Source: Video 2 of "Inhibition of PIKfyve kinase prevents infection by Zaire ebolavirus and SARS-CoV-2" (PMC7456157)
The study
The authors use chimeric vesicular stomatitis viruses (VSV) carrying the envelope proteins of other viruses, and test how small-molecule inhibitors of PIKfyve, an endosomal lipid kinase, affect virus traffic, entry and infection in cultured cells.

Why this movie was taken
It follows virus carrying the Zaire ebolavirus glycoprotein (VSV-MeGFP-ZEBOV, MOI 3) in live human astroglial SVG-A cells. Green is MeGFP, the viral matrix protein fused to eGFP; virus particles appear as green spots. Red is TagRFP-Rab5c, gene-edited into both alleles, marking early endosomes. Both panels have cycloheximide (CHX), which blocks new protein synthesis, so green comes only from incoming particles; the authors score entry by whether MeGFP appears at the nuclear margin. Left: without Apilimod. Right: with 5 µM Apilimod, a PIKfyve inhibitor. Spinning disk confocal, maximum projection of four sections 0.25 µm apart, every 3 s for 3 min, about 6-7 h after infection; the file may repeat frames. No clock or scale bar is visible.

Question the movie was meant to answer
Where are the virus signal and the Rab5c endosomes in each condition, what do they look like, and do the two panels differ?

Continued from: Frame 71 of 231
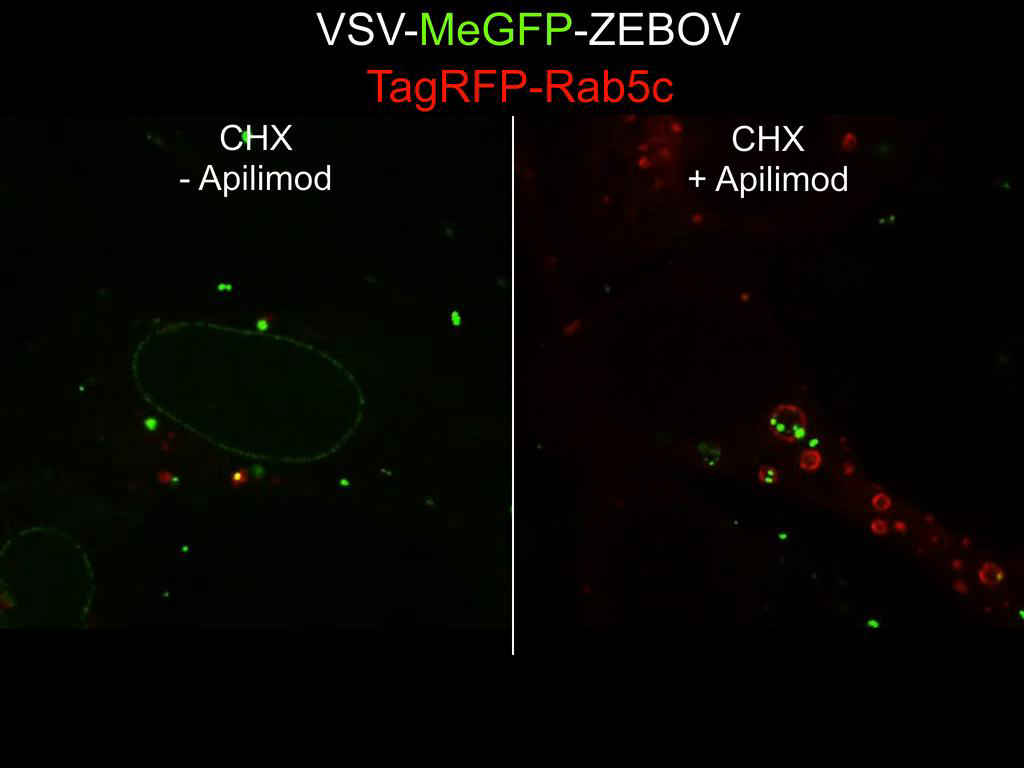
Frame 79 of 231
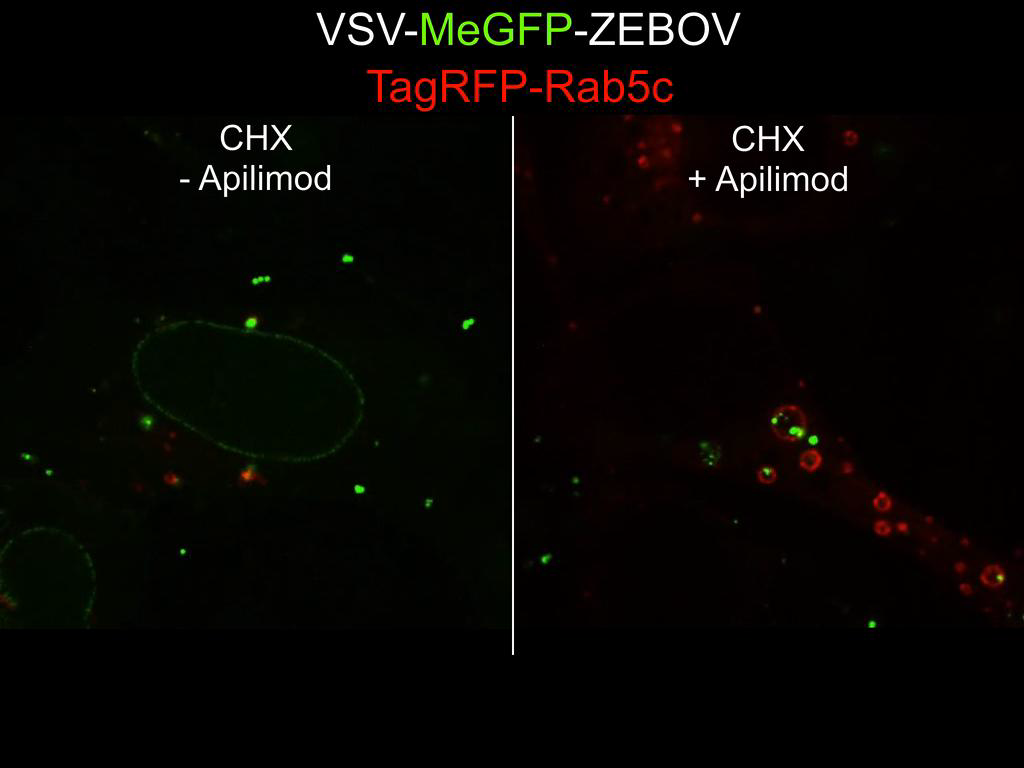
Two virus-bearing compartments beside the untreated nucleus meet. Over about 12 s the Rab5c endosome carrying virus, steady until now, moves along the nucleus, and the Rab5c-poor MeGFP patch next to it moves toward it until the two overlap. A sharp MeGFP spot then shows above the Rab5c signal, which briefly separates into neighbouring parts, and by the last time point the MeGFP there has faded. The compartments may be touching, fusing or exchanging cargo, but passing at different depths would look similar. The beaded rim does not brighten, so the fading is not evidence of virus fusion, though one particle's matrix might be too dilute to see.

Above this nucleus, a drifting particle appears as a chain of up to four beads, matching the four projected sections. This supports one particle sampled repeatedly rather than an aggregate.

In the Apilimod-treated cell, a bright particle that had held at the wall of the largest endosome lets go. Within about one 3 s step it crosses much of the lumen and comes to rest beside another at the opposite wall, while a third stays put and the ring persists. Attachment there is therefore reversible, or the particle was only resting against the membrane. The smaller endosome goes from two spots to one near its membrane, and the spot in the farther one brightens again. No nuclear rim appears.

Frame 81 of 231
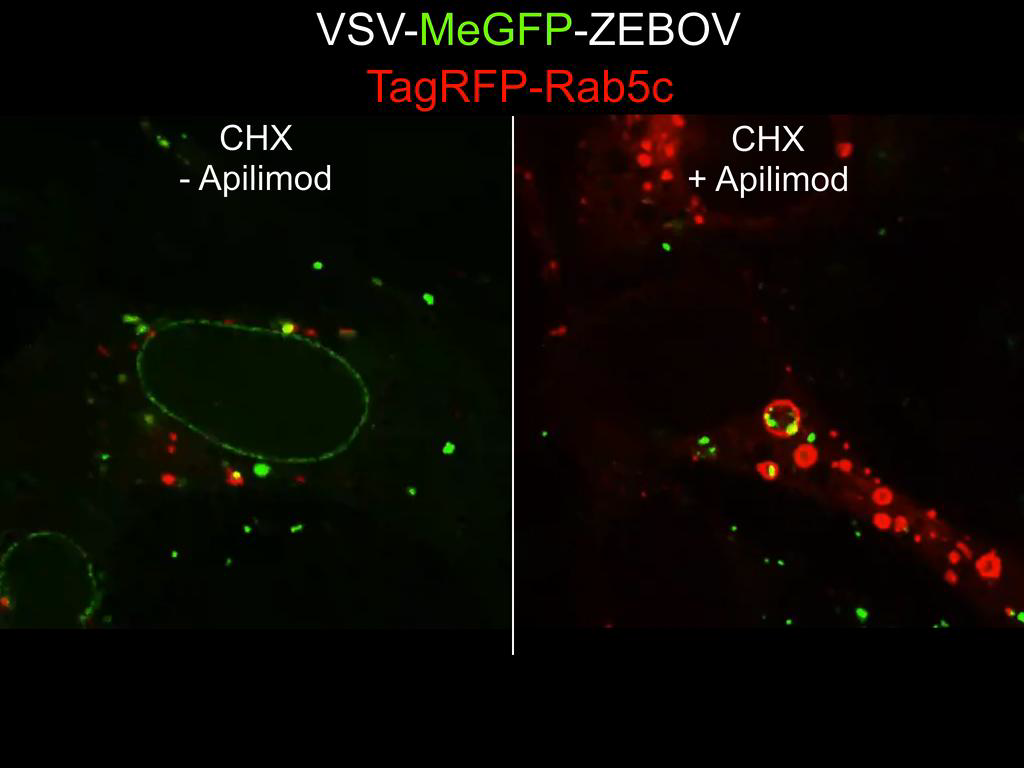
The cells have not changed state here; the recording has restarted at its first time point. Rab5c and MeGFP brighten together, the untreated nucleus shifts back, and the endosomes return to their opening arrangement. A real surge in Rab5c recruitment or matrix release would not reset everything at once, and cycloheximide blocks new MeGFP. The brighter rim is therefore not new entry.

Set side by side, the two ends of the recording, 40 time points or about 2 min at one every 3 s, show how stable each outcome is. In the Apilimod-treated cell, the largest Rab5c endosome, its smaller neighbour and the Rab5c-poor cluster hold virus at both ends, with no nuclear rim. The endosome farther out shows virus only late, so its cargo drifted into view or arrived during imaging. The untreated cells have the MeGFP rim throughout.

The rim ends the recording at about half its starting brightness. Photobleaching explains this better than loss of matrix from the nuclear margin, because Rab5c in both conditions and MeGFP inside the nucleus fade as well, while particles newly arriving from the medium stay bright.

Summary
Ebola glycoprotein carries VSV into endosomes. Fusion there releases MeGFP matrix, which can bind the nuclear margin. The movie starts hours after infection, so it shows outcomes rather than entry itself. From the first frame, untreated cells have beaded MeGFP rims on two nuclei and small Rab5c endosomes. One holding virus beside a nucleus meets a neighbouring MeGFP patch at the end, and another virus spot creeps along the nuclear margin by roughly an eighth of the nucleus's length, with pauses and reversals. In the Apilimod-treated cell, Rab5c endosomes are swollen, the largest about a seventh as wide as the untreated nucleus is long. Its brightest particles hold their places at the wall for most of the recording while dimmer ones come and go in the lumen; late on, one bright particle crosses to the opposite wall. Its neighbour's virus dims and returns inside a persistent ring. A Rab5c-poor cluster also keeps its particles. By frame 61, virus is visible in an endosome farther out that showed none at first. No nuclear rim forms. Rab5c dims gradually and the untreated rim loses about half its signal, probably by bleaching.

The file repeats 40 time points from frame 81 and again from frame 161, showing each twice. At one every 3 s that is 2 min, not the stated 3 min, so elapsed times are approximate.

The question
The panels clearly differ. Without Apilimod, MeGFP lines the nuclear margin, while remaining virus forms separate spots near the nucleus or away from it, and Rab5c endosomes are small (frames 1, 17, 41, 61). With Apilimod, Rab5c endosomes are swollen, often ring-shaped; some enclose one or more virus spots, others appear empty, and no nuclear rim is seen (same frames; frame 61 is clearest for virus within rings).

The treated nucleus shows as a dark oval beside the largest endosome. Averaged over the recording, MeGFP has no peak at its edge, whereas the untreated rim averages about two and a half times its nucleoplasm. In the companion recording with VSV's own glycoprotein, Apilimod-treated cells with equally swollen, virus-filled endosomes do show a MeGFP rim. So the drug does not prevent a rim from forming or being seen, and the block depends on the Ebola glycoprotein's route. Mechanism is only partly addressed: no fusion event is seen, few cells are shown, and display contrast may differ between panels.

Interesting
First, virus in one swollen endosome falls into two groups, bright particles fixed at the wall and dimmer ones roaming. The fixed ones may be bound to membrane, or may be larger aggregates resting against it; the late crossing shows that at least one is not permanently held. The two groups are well supported; the cause is a guess. Faster volumetric tracking, with and without protease-primed virus, would test it.

Second, one virus cluster stays compact with little Rab5c around it. It may occupy a more mature or mixed compartment. In the companion NPC1 recording, virus sits inside swollen NPC1-ringed compartments of Apilimod-treated cells that show no rim, so some virus can reach the receptor's compartment and still appear not to fuse. Earlier work with Ebola-like particles instead found Apilimod blocking their arrival at NPC1 compartments (PMC5402990). I am moderately sure there is an enclosure, unsure of its identity. Rab5c and NPC1 imaged together, with Rab7, LAMP1 and a fluid-phase dye, would identify it.

Third, the largest endosome holds many particles while other swollen ones show few or none. Endosome fusion or reduced fission could pool cargo, but chance delivery and the thin imaged slab could also explain it. I am unsure. Whole-cell volumes from drug addition onward, with two colours of virus added sequentially, would distinguish these.

